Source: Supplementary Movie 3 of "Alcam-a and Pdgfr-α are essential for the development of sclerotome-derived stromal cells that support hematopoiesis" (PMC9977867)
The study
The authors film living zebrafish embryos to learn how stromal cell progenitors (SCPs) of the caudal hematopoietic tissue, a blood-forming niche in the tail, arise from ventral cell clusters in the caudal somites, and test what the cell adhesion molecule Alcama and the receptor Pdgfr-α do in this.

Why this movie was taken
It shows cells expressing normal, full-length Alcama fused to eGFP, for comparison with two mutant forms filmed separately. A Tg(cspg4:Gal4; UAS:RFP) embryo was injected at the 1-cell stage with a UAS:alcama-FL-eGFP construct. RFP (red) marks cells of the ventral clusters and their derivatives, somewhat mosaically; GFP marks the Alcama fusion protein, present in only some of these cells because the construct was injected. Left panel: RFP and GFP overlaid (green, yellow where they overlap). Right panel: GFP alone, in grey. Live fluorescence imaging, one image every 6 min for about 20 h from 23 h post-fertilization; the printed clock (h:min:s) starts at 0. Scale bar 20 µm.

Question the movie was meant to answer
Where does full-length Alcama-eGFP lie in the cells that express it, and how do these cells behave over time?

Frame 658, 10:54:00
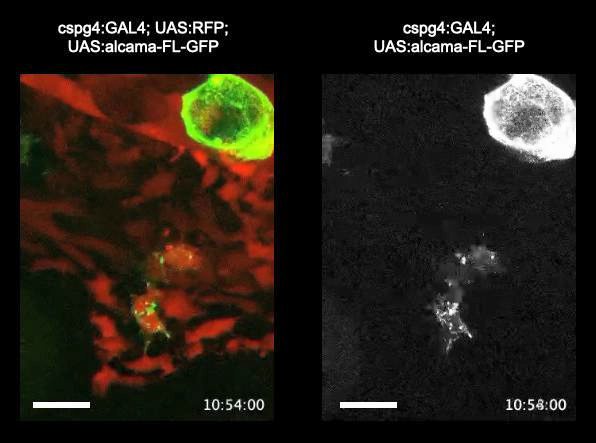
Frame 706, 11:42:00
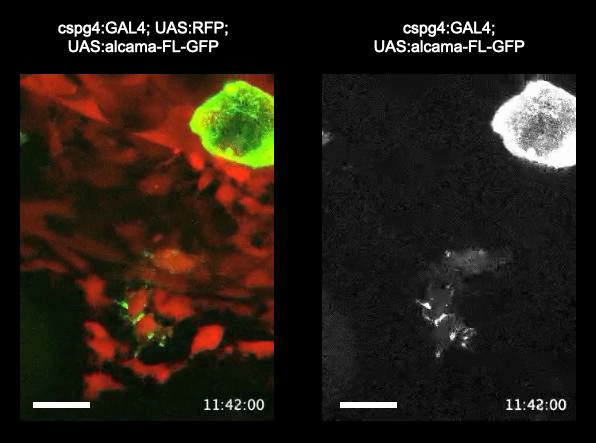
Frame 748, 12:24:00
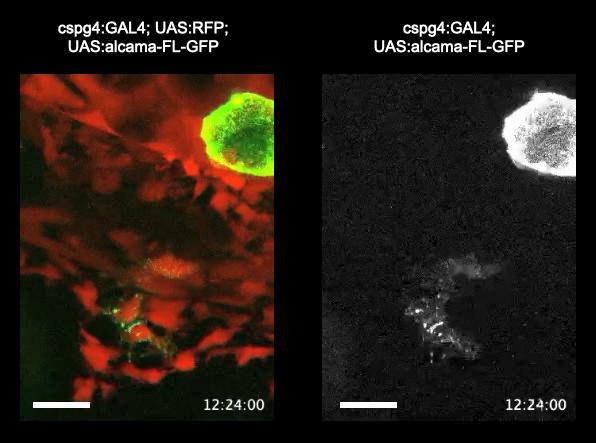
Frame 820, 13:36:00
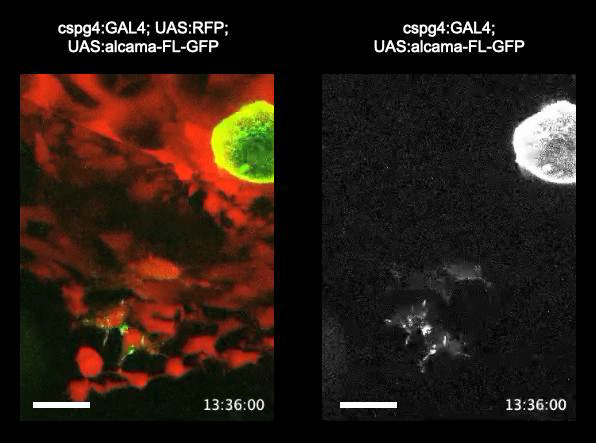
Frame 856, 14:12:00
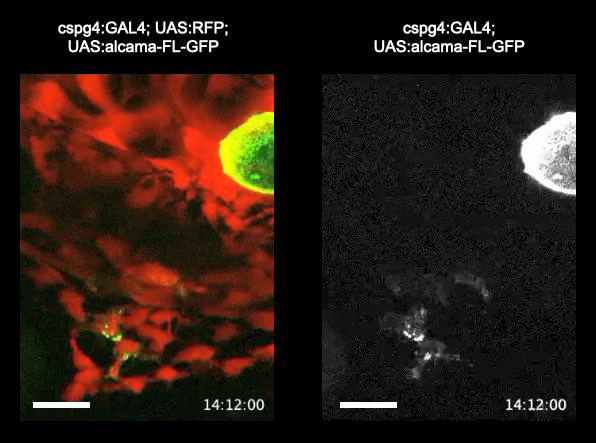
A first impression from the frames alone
Alcama-rich contact between sisters outlasts division by about four hours, shrinks to a knot, then ends as a strand. Frames: Alcama-eGFP forms a bar between the daughters by 11:00, still marks the boundary at 11:42-12:24, narrows to a bright knot by 13:36, draws into a beaded strand by 14:54, and leaves a dark gap by 15:06. The signal stays bright while the contact shrinks. Knowledge: ALCAM binds ALCAM on neighbouring cells, and a simple cytokinetic bridge would normally be expected to end sooner. Inference: migrating stromal progenitors may keep sisters paired after mitosis through a concentrating homophilic contact, which would set the spacing of the mesh. Both sisters overexpress the protein, so the contact may be artificially prolonged.

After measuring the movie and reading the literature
Sister cells stay joined four hours after dividing
In the one division that could be followed, two daughters of a labelled stromal progenitor in a zebrafish tail stayed joined for about four hours by a contact rich in the adhesion protein Alcama, which ended as a beaded thread, but the same cell had earlier made a similar though less continuous contact with another neighbour, so nothing shows that this link is special to sisters.

The tests that would decide the cause could not be run: this material has no neutral membrane marker, no midbody marker and no sister pair without Alcama. What follows rests on one division (1 of 1) in one embryo.

Stromal progenitors leave the somite as short strings of touching cells, with Alcama enriched where they touch (source paper). Is the contact left between daughters something more?

The observation holds. The cell splits at about 10:54 on the movie clock. An Alcama-eGFP bar 6.5-10 µm long lies along the boundary. It does not narrow steadily: it falls to about 3.5 µm near 12:00, returns to 6-9 µm at 12:18-13:06, and is a knot of 3-5 µm from 13:12 to 14:36. It then becomes a dimming row of beads. The weakest point along the link is 24-82 grey levels until 14:54 and 8 or less from 15:00. The link therefore lasts about four hours. Two measures do not help: peak brightness stays at 76-175 in the window after the break, and the red channel already shows deep dips at 12:30 and 14:48.

The interpretation is partly supported. A contact that spans the boundary and regrows is better read as adhesion than as a cytokinetic bridge, although the late knot could contain a midbody. That it is special to sisters is not shown. From about 4.9 to 8.9 h the same cell forms a bright, later beaded strand towards the GFP+ cell above it. This comparison is imperfect: the earlier strand is less continuous, dropping to 8-14 in 5 of 21 samples, and usually dimmer, so the sister contact may be stronger in degree. Patches elsewhere on both daughters are equally bright and the display clips, so 'concentrating' cannot be tested.

Long pairing without the construct is suggested by single cases only. One RFP-only cell divides near 13:42 and its daughters seem to stay in touch for over an hour before crowding blurs them. One Kaede pair looks adjacent nearly seven hours after mitosis. One pair with the adhesion-deficient ΔN form looks close at about two hours, without a bright bar, and apart by about six. All of these keep endogenous Alcama. Mesh spacing was not measured.

The movie legend already reports the mitosis and the intense interface by 11 h; Supplementary Fig. 2E shows the pair only after parting. The nearest paper opened is the source itself. What remains new is the duration, the regrowth and the manner of ending, in one overexpressing pair. I judge it an ordinary Alcama-rich contact, well seen but of modest interest.

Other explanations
1. Cytokinetic bridge or midbody coated with Alcama-eGFP. For: starts at cytokinesis; non-adherent human fibroblasts can keep midbodies beyond 3 h (abstract of PMC5823655 only). Against: a 6-10 µm bar that shrinks and regrows is not a midbody. No marker, so the late knot and strand may contain one. About 15% for the late part.
2. Membrane geometry (overlap, folds, retraction fibres). For: no neutral membrane marker; other patches are as bright. Against: interface peak is about 3.5-7.4 times body level; ΔN sisters in Supp. Fig. 2F show no such bar (n=1 pair, other exposure and dorsal cell). About 10% alone, likely a contributor.
3. Overexpression prolongs the contact. For: both sisters carry the construct. Against, weakly: 1 RFP-only pair and 1 Kaede pair look adjacent for hours. Not excluded; about 30% as contributor, not exclusive.
4. Adhesion specific to sisters that spaces the stromal mesh (first reader). For: longer, more continuous link than with the dorsal neighbour. Against: similar form before mitosis; no mesh measurement. About 8%.
5. Drift, focus or repeated frames. Against: loss lasts over several separate acquisitions. About 2%.

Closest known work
Nearest: PMC9977867 (source; opened): same cell, same bright sister interface at 11 h, and Alcama-rich contacts between migrating SCPs. Left as new: about 4 h duration, transient regrowth, and the ending as knot and beaded strand, in one pair.
PMC5702049 (opened): in intestinal organoids about 70% of mitotic sisters stay neighbours and 30% separate; same question, but epithelium, no Alcama, no strand.
PMC12425304 (opened): Pdgfab/Pdgfra guidance of sclerotome-derived cells; the passages found contain no sister-contact analysis.
PMC5823655 (not opened; abstract): midbodies persisting over 3 h in non-adherent fibroblasts and abscission by force; bears on the midbody rival.
Searches in checks gave nothing closer; they match titles and abstracts only.

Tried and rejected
Interface brightness against the rest of the cell as a test of concentration: fails, equal peaks elsewhere and clipping.
RFP gap as an independent clock for the break: fails, the dip is already deep at 12:30 and 14:48.
Movies 4 and 5 as sister controls: no usable division in sampled frames. Movie 6: crowded.
RFP-only sisters: 1 pair, read by eye; neighbours overlap from about 15:30, so no end time is given.
Bottleneck on the pre-mitotic strand: rough hand seeds, the body values are unreliable.
Bottleneck on the sisters: it drops at the gap seen by eye, which checks the end only.

